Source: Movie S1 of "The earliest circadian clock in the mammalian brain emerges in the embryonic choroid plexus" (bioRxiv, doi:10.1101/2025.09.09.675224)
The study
The authors culture brain slices and isolated tissues from mouse embryos of different ages, record light from clock-gene reporters for days, and ask when and where circadian (about 24 h) rhythms first appear in the developing brain.

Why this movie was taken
It surveys a whole sagittal brain slice (cut at 300 µm) from an E15.5 heterozygous PER2::LUC embryo, kept on a culture membrane with luciferin at 37 °C. PER2::LUC is a PER2-luciferase fusion; grey-level brightness is bioluminescence and reports PER2 protein abundance. Single panel, no treatment, no arrows or region labels. In the paper's analysis of E15.5 slices, the suprachiasmatic nucleus (SCN) is ventral and the fourth ventricle choroid plexus (4VCP) posterior; the pituitary gland was also measured. Images were taken hourly (60 min exposure, 4x objective, cooled CCD); the printed clock runs from 1 to 183 h over 183 frames. Scale bar 500 µm.

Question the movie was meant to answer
How does the PER2 signal change over days in different parts of the isolated slice, and does any region show a repeating daily rhythm?

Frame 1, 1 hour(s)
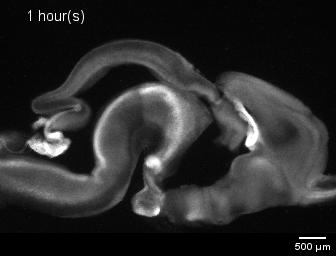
This is an isolated E15.5 mouse brain, cut near the midline and cut off from maternal signals. In mature cells, CLOCK-BMAL1 drives *Per* and *Cry* transcription, and PER-CRY complexes then accumulate and repress it, so PER2 rises and falls about once a day. In the embryo, PER2 can be present before that loop cycles or before neighbouring cells share a phase. Following PER2::LUC for a week asks which tissues can generate a rhythm on their own.

PER2 is already strongly regional in this first hour. It is highest in the 4VCP beneath the cerebellar primordium and in a strip beside the forebrain ventricle, probably another choroid plexus. These are secretory epithelia that make cerebrospinal fluid. The ventricle-facing layer of the hindbrain and midbrain floor, where progenitors and radial glia normally lie, also exceeds the deeper tissue. The pituitary is bright mainly at its margin, and a compact focus, probably infundibular or caudal hypothalamic tissue, sits above its stalk. A modest ventral hypothalamic patch ahead of the pituitary may include the SCN, while the cortex and midbrain roof are dim.

Cell density and luciferin access may add to these differences. One hour-long exposure shows abundance only, so neither phase nor rhythmicity can be judged yet.

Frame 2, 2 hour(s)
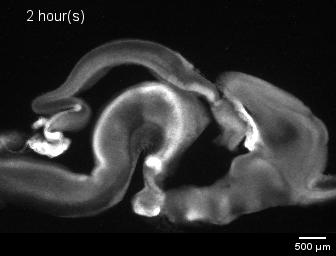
The slice is glowing more strongly within an hour, but unevenly. The gain is clearest at the rostral end of the midbrain roof, probably pretectum, where the ventricle-facing layer now stands out, and in the diencephalic tissue beside the forebrain choroid plexus. The pituitary, the ventral hypothalamic patch and the midbrain floor's ventricular layer each brighten by roughly a quarter, and the focus above the pituitary stalk also gains. The ventral forebrain hardly changes, while the caudal hindbrain dims by about a seventh. The 4VCP brightens too, although much of it is near the top of the display range, which hides part of its change.

Because tissues move by different amounts and even in opposite directions, a camera-wide change is unlikely to explain it. Fresh medium, warming and handling can induce *Per2* acutely through cAMP/CREB or glucocorticoid signalling in other preparations, and PER2 may be accumulating that way here. Luciferin soaking into a 300 µm slice and recovering ATP could also raise light output without new PER2. This is probably settling into culture, and one rising step says nothing yet about a daily cycle.

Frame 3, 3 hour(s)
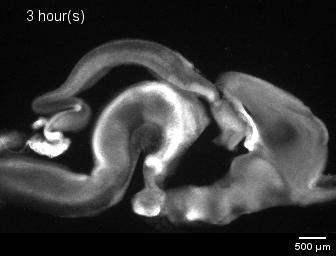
PER2 signal keeps climbing, with the largest gain along the rostral limb of the midbrain floor and in the adjoining wall, probably caudal diencephalon. At 2 h the signal was concentrated in a narrow band there. Now that band is near the display limit and the wall beside it has gained nearly half again. The band lies nearer the flexure than the open third ventricle, so this is not simply a ventricle-facing progenitor layer, and the rise may include newborn neurons. The hypothalamus, including the patch that may contain the SCN, and the ventral forebrain ahead of it gain more diffusely, by about a quarter to a third. The midbrain roof and deep hindbrain rise more modestly.

The pituitary changes little, and the upper forebrain choroid plexus strip looks slightly thinner and fainter. That contrast argues against uniform luciferin loading, though uneven access or metabolic recovery could contribute. I suspect region-specific PER2 accumulation after explantation, perhaps from acute *Per2* induction. Three hours cannot separate this transient from the rising part of a daily cycle.

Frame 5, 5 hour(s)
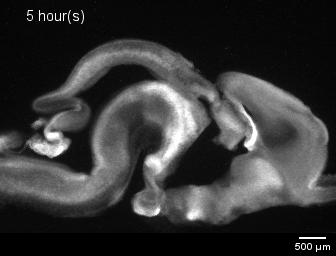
PER2 accumulation has given way to opposite trends in different tissues. The ventricle-facing layer of the hindbrain and midbrain floor loses signal progressively over these two hours, as do the pretectal ventricular layer and the focus above the pituitary stalk. The 4VCP frond also falls below display saturation, while its attachment stays brighter. Meanwhile the midbrain roof gains a broad band within its wall, and the ventral forebrain brightens.

These simultaneous rises argue against a slice-wide loss of luciferin or camera sensitivity. In the ventricular layer, PER2 degradation is probably outpacing synthesis as an acute response to explantation fades; in other cells, CK1 phosphorylation and β-TrCP target PER2 for proteasomal destruction within hours. Local loss of ATP or oxygen could also dim luciferase. Deeper tissue seems to respond later, since radial migration is too slow to shift this much signal in two hours. One rise and fall is not yet a rhythm.

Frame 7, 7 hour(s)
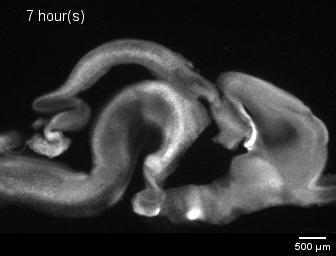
PER2 is now falling in most of the tissue that surged after explantation, while a small ventral hypothalamic focus keeps gaining. Hour by hour, the signal drops through the rostral limb of the midbrain floor and its adjoining wall, the focus above the pituitary stalk, the diencephalic tissue beside the forebrain choroid plexus, and the 4VCP. The focus ahead of the pituitary has a brighter, broader core, and its position fits the SCN, whose neurons in the mouse are born by E15 (PMC4249487). Two other tissues are still accumulating signal: the midbrain roof gains about a tenth and deep hindbrain tissue slightly less.

Such local gains make a slice-wide loss of luciferin unlikely. Probably the acute induction is ending and PER2 is being cleared in the early responders, while ventral hypothalamic, roof and hindbrain cells are still accumulating it, on a rising phase or a slower culture response. Seven hours cannot distinguish these.

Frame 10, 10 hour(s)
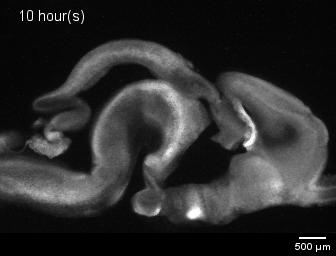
PER2 clearance now dominates and has reached tissue that was still gaining a few hours ago. The midbrain roof's inner band peaks at about 7 h and then fades, so its late rise looks like a delayed transient. The rostral limb and its adjoining wall, the focus above the pituitary stalk, the diencephalic tissue beside the forebrain choroid plexus and the 4VCP all keep dimming, and the pituitary margin loses about a quarter of its signal. A decline over hours fits PER2 turnover outpacing new synthesis, though falling luciferin or ATP could add to it.

The exceptions argue against a purely slice-wide loss. The possible SCN focus is strongest at about 8-9 h and has barely eased, while the tissue just above it loses about a fifth. Deep hindbrain tissue gains slightly to about 9 h. The ventricle-facing layer of the hindbrain and midbrain floor regains about a tenth after its 7 h low, so its cells have resumed net accumulation. The forebrain choroid plexus roughly holds along its upper strip while its lower end softens, perhaps because its epithelial cells differ in timing, or because the sheet has shifted. Only a second rise about a day later would suggest a clock.

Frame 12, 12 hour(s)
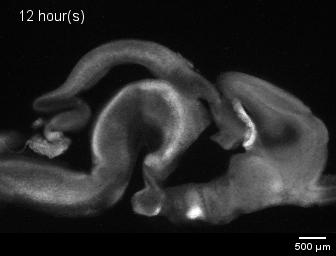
PER2 decline has now reached tissues that were holding out at 10 h. Deep hindbrain tissue, the ventral forebrain and the cortex dim over these two hours. The possible SCN focus also softens, with a smaller saturated core and a fainter halo, so it has passed a peak at about 8-9 h, roughly 5 h after the midbrain floor's. The rostral limb, midbrain roof and pituitary interior keep fading, and the forebrain choroid plexus loses some signal at its lower end.

Two tissues depart from this trend. The main 4VCP frond slows almost to a halt, while the small piece beside it already gains. The ventricle-facing layer of the caudal midbrain floor and hindbrain continues its recovery and is now about a sixth brighter than at 7 h. Synthesis has probably overtaken PER2 degradation in these layers, although better access to luciferin and oxygen at the surface could help sustain light. The ventricular layer's second rise comes only about nine hours after its first high, too soon for a daily cycle, so a delayed culture response is the likelier reading. With decline this widespread elsewhere, some loss of luciferin or ATP is harder to exclude than before; a later rebound would argue against it.

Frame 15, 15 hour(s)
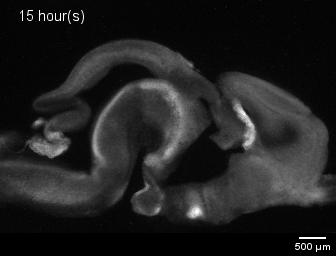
PER2 is building up again in the 4VCP while most neural tissue keeps losing it. The 4VCP frond brightens steadily from its 12-13 h low and the small piece beside it from an earlier one near 9-10 h, the first clear choroid plexus rebound in this slice. The frond's low comes about half a day after the high starting signal, as expected if the epithelial clock has passed its trough and CLOCK-BMAL1 is driving *Per2* again. A full second peak is still needed, and a slower culture response could also rise here.

The pituitary's stalk-side margin also gains, while its ventral rim dims, so its cell populations probably differ in timing. The forebrain choroid plexus stays bright, with some gain along its upper part and a softer lower tip.

The possible SCN focus shrinks and its halo fades, and the ventral forebrain, rostral limb, midbrain roof and deep hindbrain decline further. The ventricle-facing layer has turned down as well, losing about a tenth, so its recovery crested near 12 h. Opposite trends again argue against luciferin loss alone, although deep tissue could still be losing ATP or oxygen.

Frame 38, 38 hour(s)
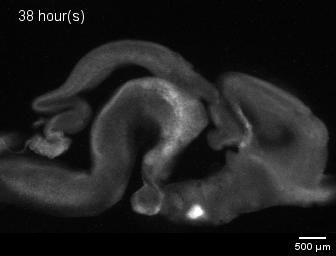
PER2 rebounds through most of the slice about a day after explantation, but at different times in different tissues. The 4VCP climbs to a second peak at about 26 h, then halves by 38 h. The ventral hypothalamic focus bottoms near 20 h, swells to its strongest at about 32-33 h, a day after its 8-9 h peak, and is slightly smaller by 38 h. The pituitary rises first at its stalk-side margin, at about 21-23 h, and at its ventral rim by about 30 h. Daily spacing with separate phases suggests local PER-CRY feedback loops, although two peaks, one possibly set by explantation, do not prove sustained rhythms.

Most neural tissue rebounds too, though well below its first surge: the cortex, rostral limb and adjoining wall, midbrain roof and ventral forebrain recover to broad highs at about 28-31 h, and the deep hindbrain to about 33 h. The early surge was therefore probably partly clock-driven, or explantation briefly aligned weak cellular clocks; a slice-wide metabolic recovery would less easily explain the staggered timing.

The forebrain choroid plexus fades and thins after about 23 h, through PER2 decline, sheet contraction or cell loss. The caudal ventricle-facing layer falls by about a third to 21-22 h and regains only slightly by 32 h, perhaps because progenitors differentiate or share phase poorly.

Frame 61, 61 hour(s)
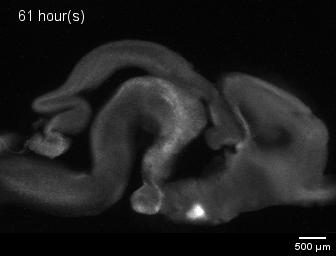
The 4VCP and the possible SCN focus each complete a third PER2 peak, so both now look like clocks running in isolated tissue. The 4VCP brightens to a high near 50 h and dims by 61 h. The ventral focus shrinks to a low near 44 h, is strongest at about 55 h and eases slightly afterward. Each peak comes about a day after the last, and the epithelium still leads by about 5 h. Explantation alone would not readily restart the rise daily, so self-sustained PER-CRY feedback is likely, with cells synchronised enough to show a collective rhythm.

The pituitary also completes another cycle, from a low near 42 h to a high near 54-55 h, then dims. The forebrain choroid plexus regains a little signal along its upper strip at about 51 h before fading, which makes cell loss a poor explanation for its earlier thinning. The cortex drifts weakly upward from about 43 to 57 h.

The rostral limb, midbrain roof and deep hindbrain, which rebounded on the first day, drift down without a clear new peak, and the limb grows more diffuse, as if their cells are losing synchrony or PER2 expression. The caudal ventricle-facing layer also keeps fading.

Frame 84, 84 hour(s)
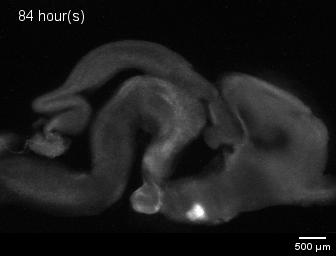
The possible SCN focus completes a fourth PER2 peak, shrinking to a low near 67 h, swelling again to about 78-79 h and contracting by 84 h. Its peaks have come about 23-24 h apart since the first day, and the saturated core stays large while most other tissue dims. Its cells therefore probably still cycle together; in the mature SCN, neuropeptide and synaptic coupling hold phases aligned, though this movie cannot show whether such coupling exists yet.

The 4VCP rises only modestly from about 65 h to a peak near 74 h before fading, so its lead of about 5 h persists but its swing is shrinking. Its cells may be drifting out of phase, or losing PER2 expression or luciferin. The pituitary completes a clear cycle too, strongest on its hypothalamic-side rim at about 76-77 h and at its ventral rim at about 79 h, then softens.

The rostral limb loses its grainy bright patches and declines without a clear daily rebound, and the lower forebrain choroid plexus also fades. High early PER2 in the limb evidently did not ensure a lasting collective rhythm, although unsynchronised single-cell cycles could remain hidden.

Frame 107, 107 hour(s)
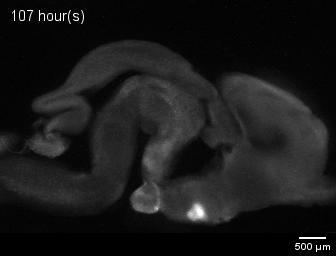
The possible SCN focus completes a fifth PER2 peak, so its clock still runs after four days in isolation. It contracts to a low near 90 h, with its caudal lobe dimming most visibly, then refills from about 95 h to a maximum near 102 h and eases by 107 h. That is again about 23-24 h after the last peak. A shared rise this late implies that many of its cells keep similar phases, probably through local coupling, although slow drift among accurate single-cell clocks would look the same. Because the core is near saturation, its true swing is hidden.

The pituitary keeps its own daily swing: its hypothalamic-side rim rises by about a seventh from an 89 h low to a high near 99 h, slightly ahead of the focus, and its ventral rim peaks near 102 h. The 4VCP also completes a faint fifth peak, rising by about 7% from an 88 h low to about 99 h, so its rhythm is strongly damped but not lost, consistent with dephasing or falling PER2 or luciferin. The rostral limb declines without rebound, holding most signal near the pituitary stalk, while the forebrain choroid plexus strip fades.

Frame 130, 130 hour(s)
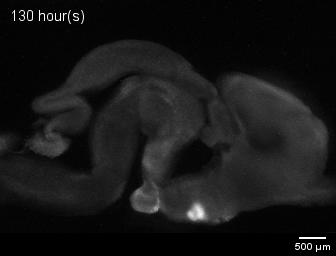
The possible SCN focus completes a sixth PER2 peak, so its clock keeps cycling beyond five days in isolation. It dims to a low near 115 h, refills by 122 h, is strongest near 125-126 h and is easing by 130 h. Both trough and peak fall about 24 h after the previous ones. At the low, less of the core is saturated and separate lobes show, so more of its swing is visible than before. The lobes rise broadly together, which suggests that cells across the focus still share a phase. Probably they are coupled, though hourly whole-region light cannot prove it.

The pituitary completes a smaller cycle as well: its hypothalamic-side and ventral rims each gain just under a tenth from about 112-113 h to highs near 123-124 h, on its earlier daily schedule. The 4VCP shows a last faint swell of about 5% near 121 h, a few hours ahead of the focus as before. The rostral limb fades further, even near the stalk. Dephasing, falling PER2 expression or luciferin loss could shrink or flatten these signals. Luciferin loss alone would not explain the focus's renewed rise.

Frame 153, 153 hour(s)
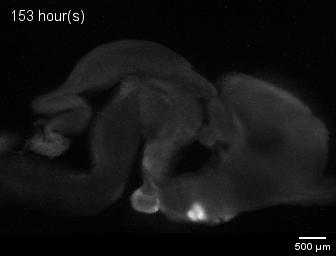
The possible SCN focus completes a seventh PER2 peak, so its collective rhythm outlasts six days without maternal signals. It falls to a low near 139 h, is already refilling by 141 h, peaks around 150 h and is only slightly softer by 153 h. Averaged over all its peaks, the period is about 23-24 h. Its lobes dim and recover together, within about an hour of one another. That fits cells holding one another in phase, although coupling remains an inference.

Those lobes now stay distinct even near the peak, where earlier peaks merged into one saturated core, and the maximum is about a tenth lower than at the previous peak. Less PER2, mild dephasing or dwindling luciferin could each account for that.

The pituitary rim still swells by about 4-5% near 144-147 h, a damped continuation of its daily cycle. The 4VCP no longer shows a convincing one, and the cortex, ventral forebrain and rostral limb fade slowly without rebound. A gradual loss of luciferin or viability could contribute to this shared decline, but would not produce the focus's daily rise.

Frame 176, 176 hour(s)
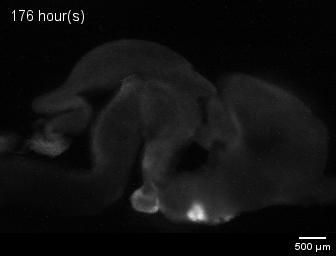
The possible SCN focus rises for an eighth time, so its collective clock still runs after a week in isolation. Its lobes dim after 153 h to a low near 161-165 h, begin refilling by 168 h and are brightest at 172-176 h. That matches the roughly 23-24 h spacing of earlier cycles, although the signal has not yet turned down, so the peak time is open. The lobes recover together to about their 153 h level, which suggests that PER2 synthesis and shared phase have both largely held over this cycle. Local coupling probably helps maintain that shared phase.

The cortex and ventral forebrain keep losing signal, most visibly along the cortex's outer margin, and the rostral limb and hindbrain fade too. The pituitary rim and 4VCP stay dimly visible without a clear peak. Their cells may be out of phase or making less PER2. Declining viability or luciferin could deepen this loss, but neither explains the focus's recovery.

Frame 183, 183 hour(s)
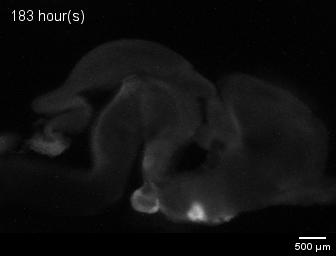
The possible SCN focus has turned down, completing an eighth PER2 peak at about 175-176 h, close to a day after the 150 h peak. Its lobes stay bright for the first hour or two, then lose intensity by 181-183 h, with the caudal lobe dimming most visibly, as the halo over the ventral hypothalamus thins. PER2 degradation is probably overtaking synthesis as PER-CRY repression sets in. A coherent peak and fall this late, in tissue explanted at E15.5, supports a self-sustained collective clock, although the recording stops before the next trough.

The pituitary rim and the 4VCP hold nearly steady, without a clear peak. The cortex fades a little further along its outer margin, continuing its non-rhythmic decline. Over the week, then, high PER2 was widespread at first, and much of the neural tissue rebounded once, but lasting rhythm was restricted: the 4VCP cycled with shrinking swings for about five days and the pituitary for about six, while only the ventral focus kept a strong rhythm to the end. Flat regional light cannot exclude unsynchronised cellular clocks elsewhere.

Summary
In mature cells, CLOCK-BMAL1 drives *Per* and *Cry*, and PER-CRY complexes then repress it, so PER2 rises and falls about daily. This isolated E15.5 brain begins with widespread, uneven PER2, highest in the choroid plexuses, the ventricle-facing hindbrain and midbrain layer, and the focus above the pituitary stalk. PER2 surges at 3-4 h in the rostral limb of the midbrain floor and at about 7-9 h in the midbrain roof and deep hindbrain, then falls. Most of this tissue rebounds once, more weakly, at about 28-34 h, so the surge probably mixes a response to explantation with clocks briefly aligned by it.

Tissues then diverge. The 4VCP peaks at about 26, 50, 74, 99 and 121 h with shrinking swings. The pituitary also cycles daily, peaking near 28-30, 54, 77-79, 99-102, 123 and 145 h, and damps. A ventral hypothalamic focus, whose position fits the SCN, peaks eight times, from 8-9 h to about 175 h, roughly 23-24 h apart. Its collective rhythm suggests local feedback loops sharing a phase, probably through coupling. Most other tissue fades, through lower PER2, dephasing, or declining luciferin or viability.

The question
Yes, in three places. The ventral focus shows a repeating daily PER2 rhythm throughout, with peaks near 8-9, 32, 55, 79, 102, 125, 150 and 175 h and lows near 20, 44, 67, 90, 115, 139 and 163 h. The 4VCP completes five cycles after the opening transient and the pituitary at least six, both damping: the 4VCP swing falls from more than a quarter of its mean level to a few per cent. The rostral limb, midbrain roof and hindbrain rebound once and then decline; the cortex shows one rebound and at most faint swells near 57 and 80 h.

The movie answers clearly for the focus and for the early 4VCP and pituitary, less so for their late, small swings. It is one slice without region labels, display saturation hides part of the focus's swing, and flat regional light could conceal unsynchronised cellular clocks.

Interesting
1. The rostral limb, midbrain roof, cortex and deep hindbrain surge in the first hours and rebound about a day later, after which the limb, roof and hindbrain lose signal without further clear peaks. Their cells may hold weakly coupled clocks briefly aligned by explantation. Confidence is moderate. Single-cell bioluminescence, with forskolin or a medium change at 100 h, would show whether rhythms return.

2. The caudal ventricle-facing layer is PER2-rich at 1 h, dips at 7 h, recovers to 12 h, regains only slightly near 32 h and then fades for days. The first two highs are too close for a daily cycle. Progenitors may express PER2 without a collective clock and lose it as they differentiate; better luciferin access at the surface is an alternative. Confidence is low. PER2 with SOX2 immunostaining at fixation times across the day, in vivo and in culture, would test this.

3. The 4VCP peaks about 3-6 h before the focus in five successive cycles. The lead is fairly certain; any influence is speculative. An isolated E13.5 4VCP in a companion movie also peaks daily, so a young choroid plexus can cycle without the SCN. In later-stage tissue, choroid plexus co-culture shortens the SCN's period, but not the reverse (PMC5852131), whereas SCN lesions in adult mice strongly damp the choroid plexus clock (PMC11131265). Removing the 4VCP, or explanting at different times of day, would separate influence from phase set by dissection.

